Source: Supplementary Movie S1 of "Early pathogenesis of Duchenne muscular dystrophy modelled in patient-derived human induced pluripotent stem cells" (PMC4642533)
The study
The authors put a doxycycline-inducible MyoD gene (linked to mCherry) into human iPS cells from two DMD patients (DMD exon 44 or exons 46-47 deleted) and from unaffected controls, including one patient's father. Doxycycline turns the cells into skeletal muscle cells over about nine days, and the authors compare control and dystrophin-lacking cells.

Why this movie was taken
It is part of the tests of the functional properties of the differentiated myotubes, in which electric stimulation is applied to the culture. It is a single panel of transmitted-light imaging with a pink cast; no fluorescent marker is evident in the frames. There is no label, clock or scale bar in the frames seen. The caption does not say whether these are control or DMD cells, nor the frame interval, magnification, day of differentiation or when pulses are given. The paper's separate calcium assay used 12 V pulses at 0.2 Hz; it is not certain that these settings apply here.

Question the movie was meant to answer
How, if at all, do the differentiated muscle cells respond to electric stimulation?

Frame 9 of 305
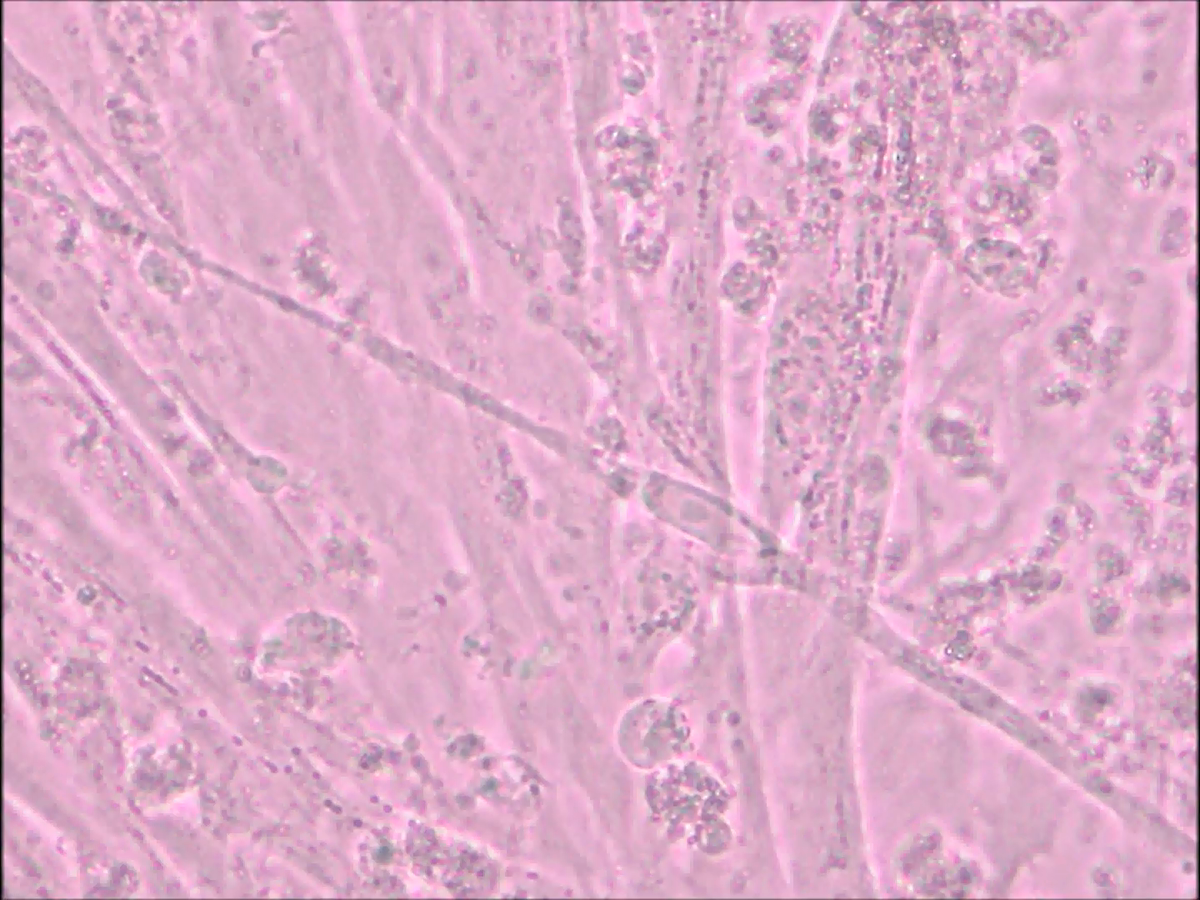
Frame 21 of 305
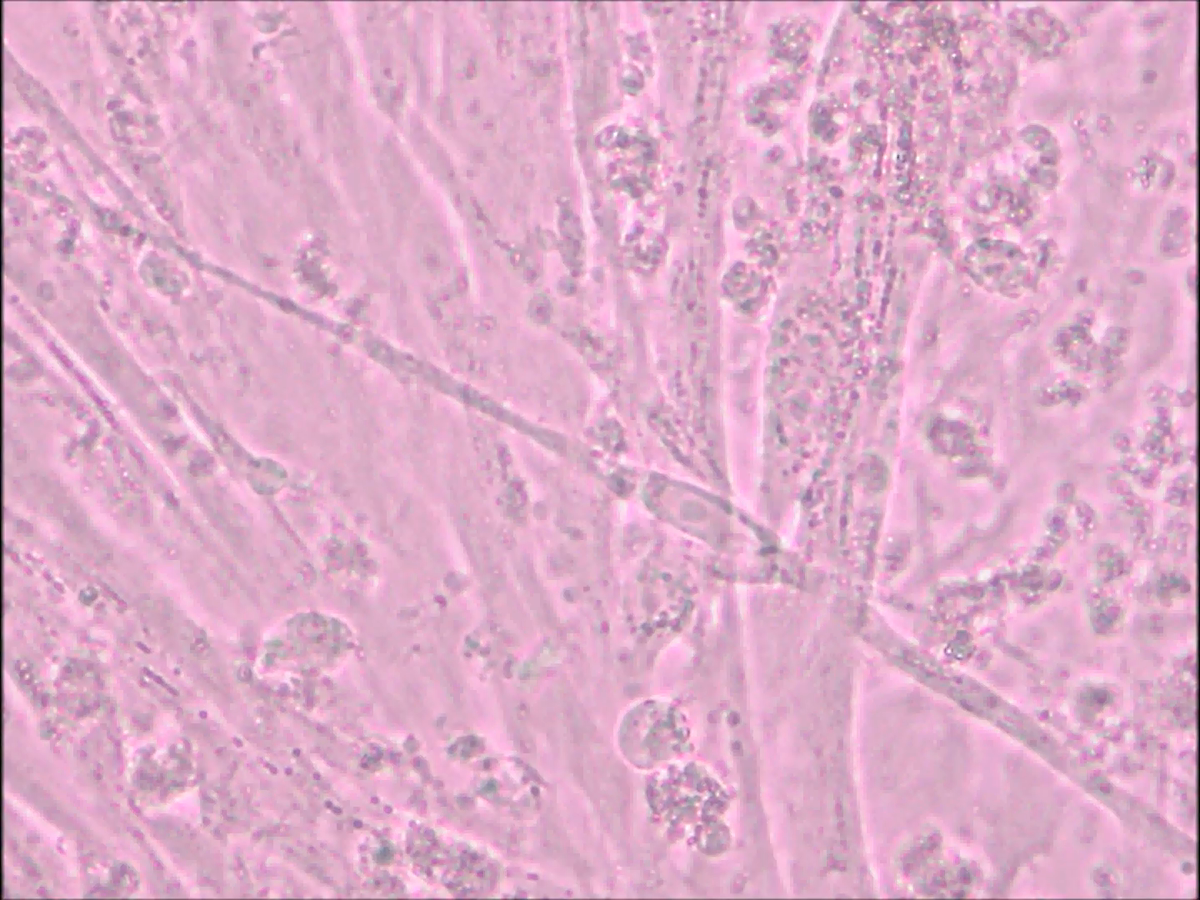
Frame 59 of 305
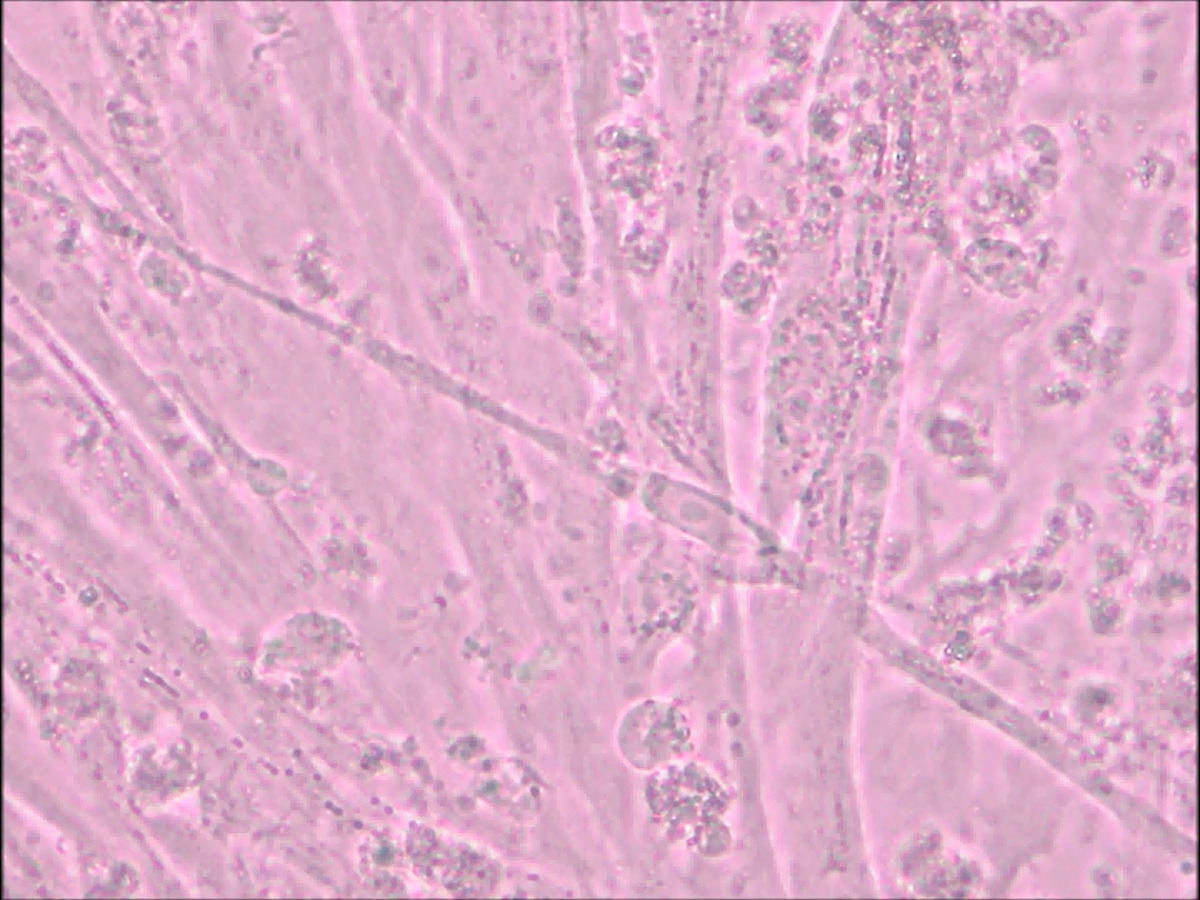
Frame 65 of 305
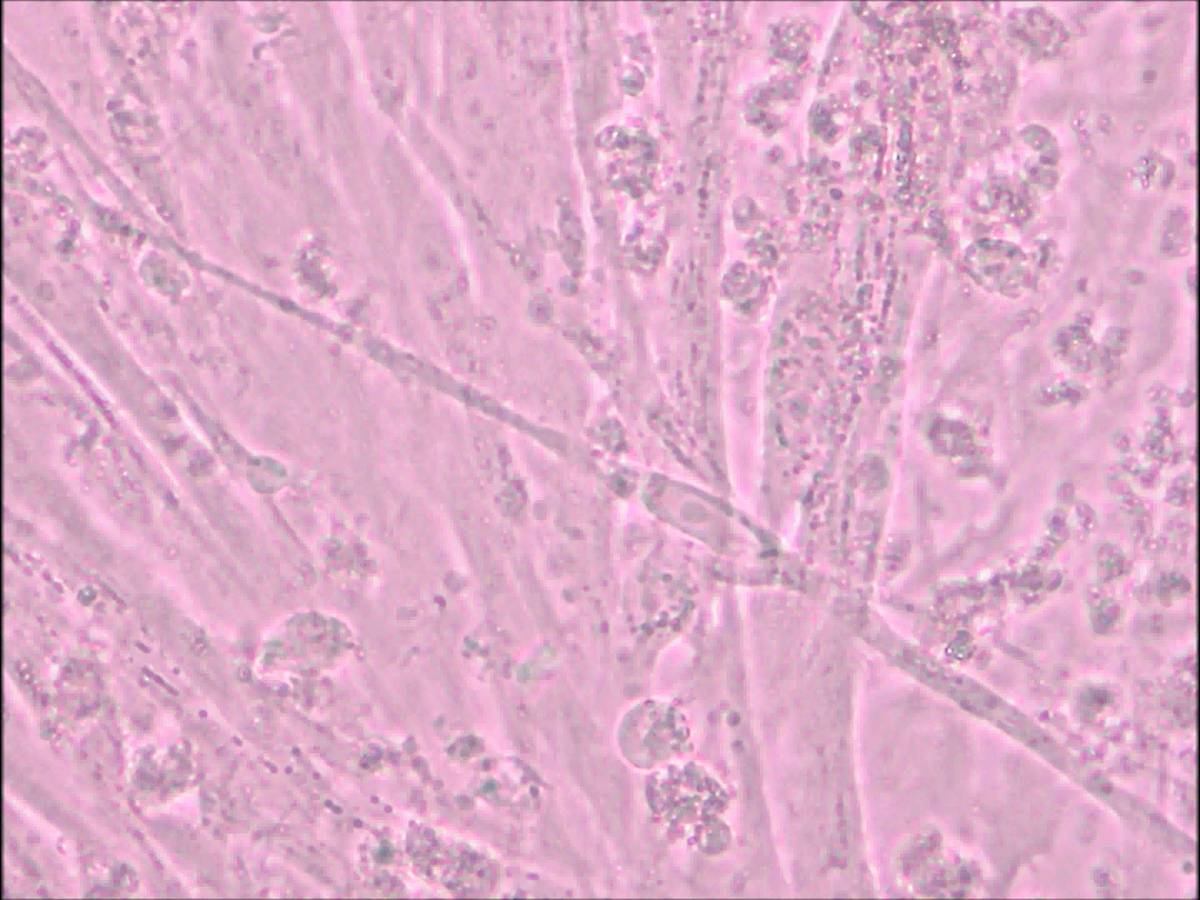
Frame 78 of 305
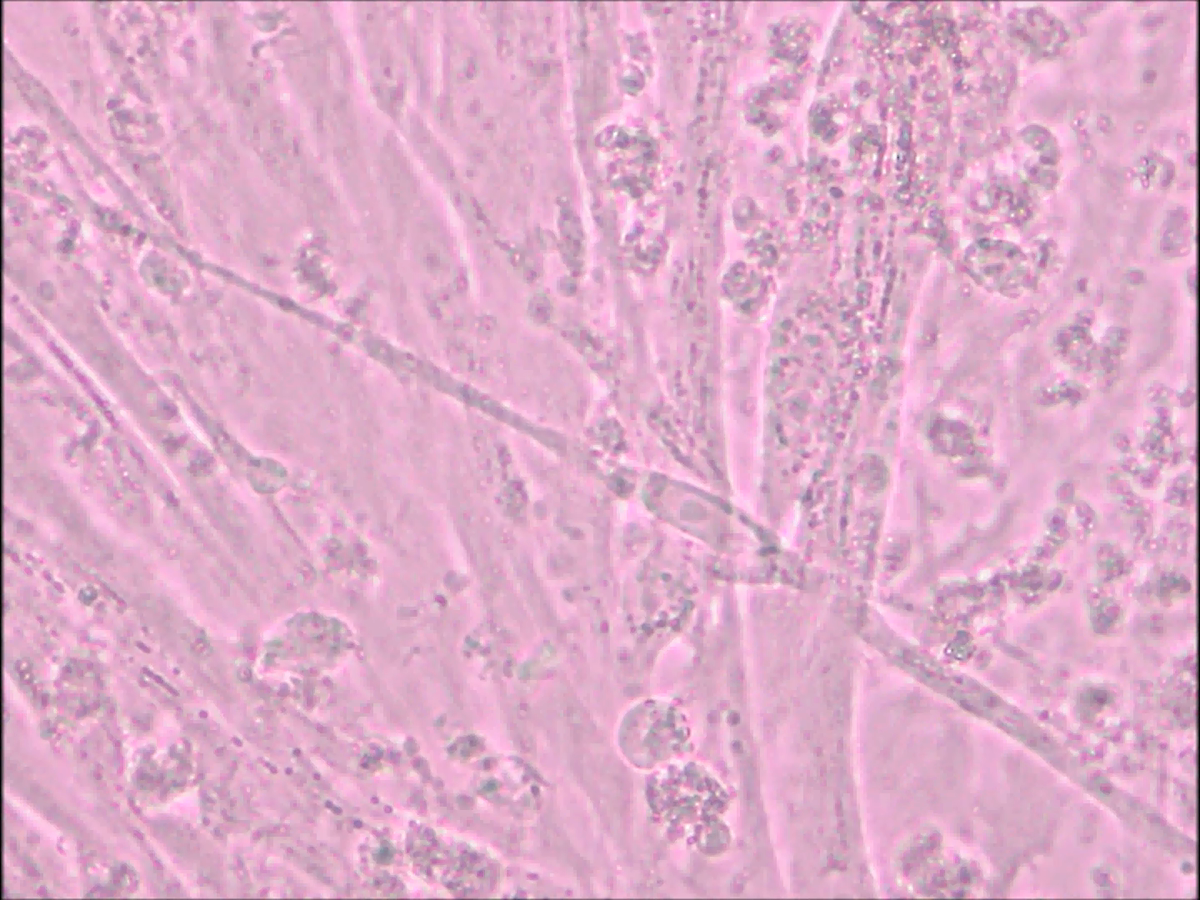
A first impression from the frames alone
Crossing cells answer every second event, then miss two in a row and resume in phase. The crossing cells pull the long fibre sideways with the broad cell's first, third, fifth and seventh twitches (near frames 5, 65, 125 and 185). They stay silent for the eighth and ninth, then return with the tenth (near frame 273). Their pulls look similar in size and no clear half-sized pull was noted, so they seem to fire fully or not at all. A switch from one response in two to one in three, while the neighbour never misses, is known in other excitable tissue when recovery time or threshold sits close to the drive. Here the cause could be incomplete recovery of membrane excitability, slow refilling of calcium stores or a pulse near threshold; choosing between them is a guess. A simple on/off responder scored over a short window would be misclassified.

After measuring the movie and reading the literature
One muscle cell group skips half its twitches
In one dish of human stem-cell-derived muscle, a broad cell twitched in 10 of 10 beats while one neighbouring cell group pulled fully in 5 of 10 (beats 1, 3, 5, 7 and 10) and showed no clear pull in the other five.

What cannot be tested comes first: the movie has no pulse marker and no change of voltage or rate, so the cause of the skipping is open. The skipping itself is real.

A broad cell twitches 10 of 10 times, every 29.85 frames. One group of cells crossing under the long fibre pulls it at 5 of the 10: twitches 1, 3, 5, 7 and 10. In its middle part hits measure 1.11 +/- 0.07 half-resolution pixels and misses 0.00 +/- 0.04, and fixed-phase windows separate them too. Raw-frame kymographs agree. No half-sized pull appears. A small one is not excluded: at twitches 2, 4, 6 and 8 the cells are still relaxing, and near the junction the fibre shows residual shifts at misses.

The file holds each image for four frames and has refresh jumps near every odd twitch. This creates false alternation in the broad cell and near the junction, which disappears on folding. It cannot explain the crossing cells: twitch 9 has the timing of the hits and is missed, twitch 10 that of the misses and is hit.

Twitch 5 is not an ordinary hit, because a band to the left contracts strongly only then (1 of 10).

Two explanations remain close. Marginal capture, where pulses sit near a firing threshold, fits the miss at 9 after the same rest that preceded earlier hits. Slow recovery fits the absence of consecutive hits (6 of 252 arrangements, p = 0.024, post hoc). A lower-left strip seemed to favour the first by firing twice running, but once movement shared with its neighbours is removed only twitch 9 clearly remains, so that support is withdrawn. Its half-size movement at twitch 4 also does not fit strict on/off firing there. I put marginal capture at 0.45 and recovery at 0.30. Alternating polarity alone predicts the wrong outcome at 9 and 10. The proposed switch to one-in-three rests on one gap.

The paper says only that stimulated contractions were observed. All five figures and Figure S3 were viewed; none plots contraction or skipped pulses. Nearest is PMC4743112, on poorly excitable mouse fibres that respond at alternating ends to alternating polarity. PMC7712960 reports reliable following in human iPSC myotubes. What is left as new is a single example of irregular skipping next to a reliable neighbour.

Genotype and pulse settings are unknown, so nothing follows about DMD. A pulse-marked recording at varied voltage and rate would decide.

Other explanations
1. Recovery-limited 2:1 response, about 0.30. Seen for: 1-3-5-7 and 0 of 5 hits consecutive. Against: the miss at 9 after two intervals; hit 10 after three intervals is not larger (0.99 against 1.13-1.17 in the middle). The '1-in-2 to 1-in-3' switch is a single interval (1 of 4 gaps). Untested: rate change.
2. Alternating pulse polarity with a marginal cell, about 0.13. Known in poorly excitable fibres (PMC4743112). Against: pure alternation predicts a hit at 9 and a miss at 10; both fail. It could only bias a marginal threshold. Polarity here unstated.
3. Spontaneous or neighbour-triggered contraction of the crossing cells, about 0.10. Against: 5 of 5 hits coincide with a broad-cell twitch, including one after an odd interval. Untested: no stimulus-off period.
4. Codec, frame-hold, drift artefact, below 0.02: tested and excluded.
5. Graded weak contractions at skipped events: half-sized ones not seen; small ones (below about 10-20%) not excluded because of the relaxing tail and junction-side residuals.

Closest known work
NEAREST: PMC4743112 (opening part read): adult mouse fibres with defective excitability contract at alternating ends under alternating-polarity field pulses, also seen in some fibres of intact wild-type and mdx muscle. Same: poor excitability alters pulse-by-pulse responses in skeletal muscle. Differs: strict polarity alternation, adult mouse fibres, no skipping of two in a row. What is left as new: one example of irregular skipping (5/10) beside a cell with 10/10, in human iPSC-derived muscle.
PMC3534077 (passages read): C2C12 myotubes, 1 Hz, about 80% contract, synchronised. Same: incomplete recruitment. Differs: averages; no per-pulse skipping in passages read.
PMC7712960 (passages read): human iPSC myotubes reliably follow 0.33-1 Hz; speaks against skipping being general.
PMC6695424 (passages read): human myotubes contract relatively poorly at 1 Hz. 
PMC10163276 (passages read): only fibres twitching to both polarities were studied.
PMC13394671 (keyword search only): nothing on threshold or polarity found.
PMC9067505, PMC8539281 (abstract openings only): cardiac alternans; other tissue.

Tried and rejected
Rejected after test: refresh/frame-hold artefact, sampling-phase aliasing, global drift (under about 0.13 half-resolution pixel), half-sized responses, drag by the broad cell as cause of the hits (it twitches at all 10). An apparently strict odd-even response near the junction was a sampling artefact. My own earlier claim that a lower-left strip fires on consecutive pulses was withdrawn after drag regression, and the bound on hidden partial pulls was loosened from 5-10% to about 10-20%. Not testable: threshold, recovery, polarity, spontaneity, genotype.

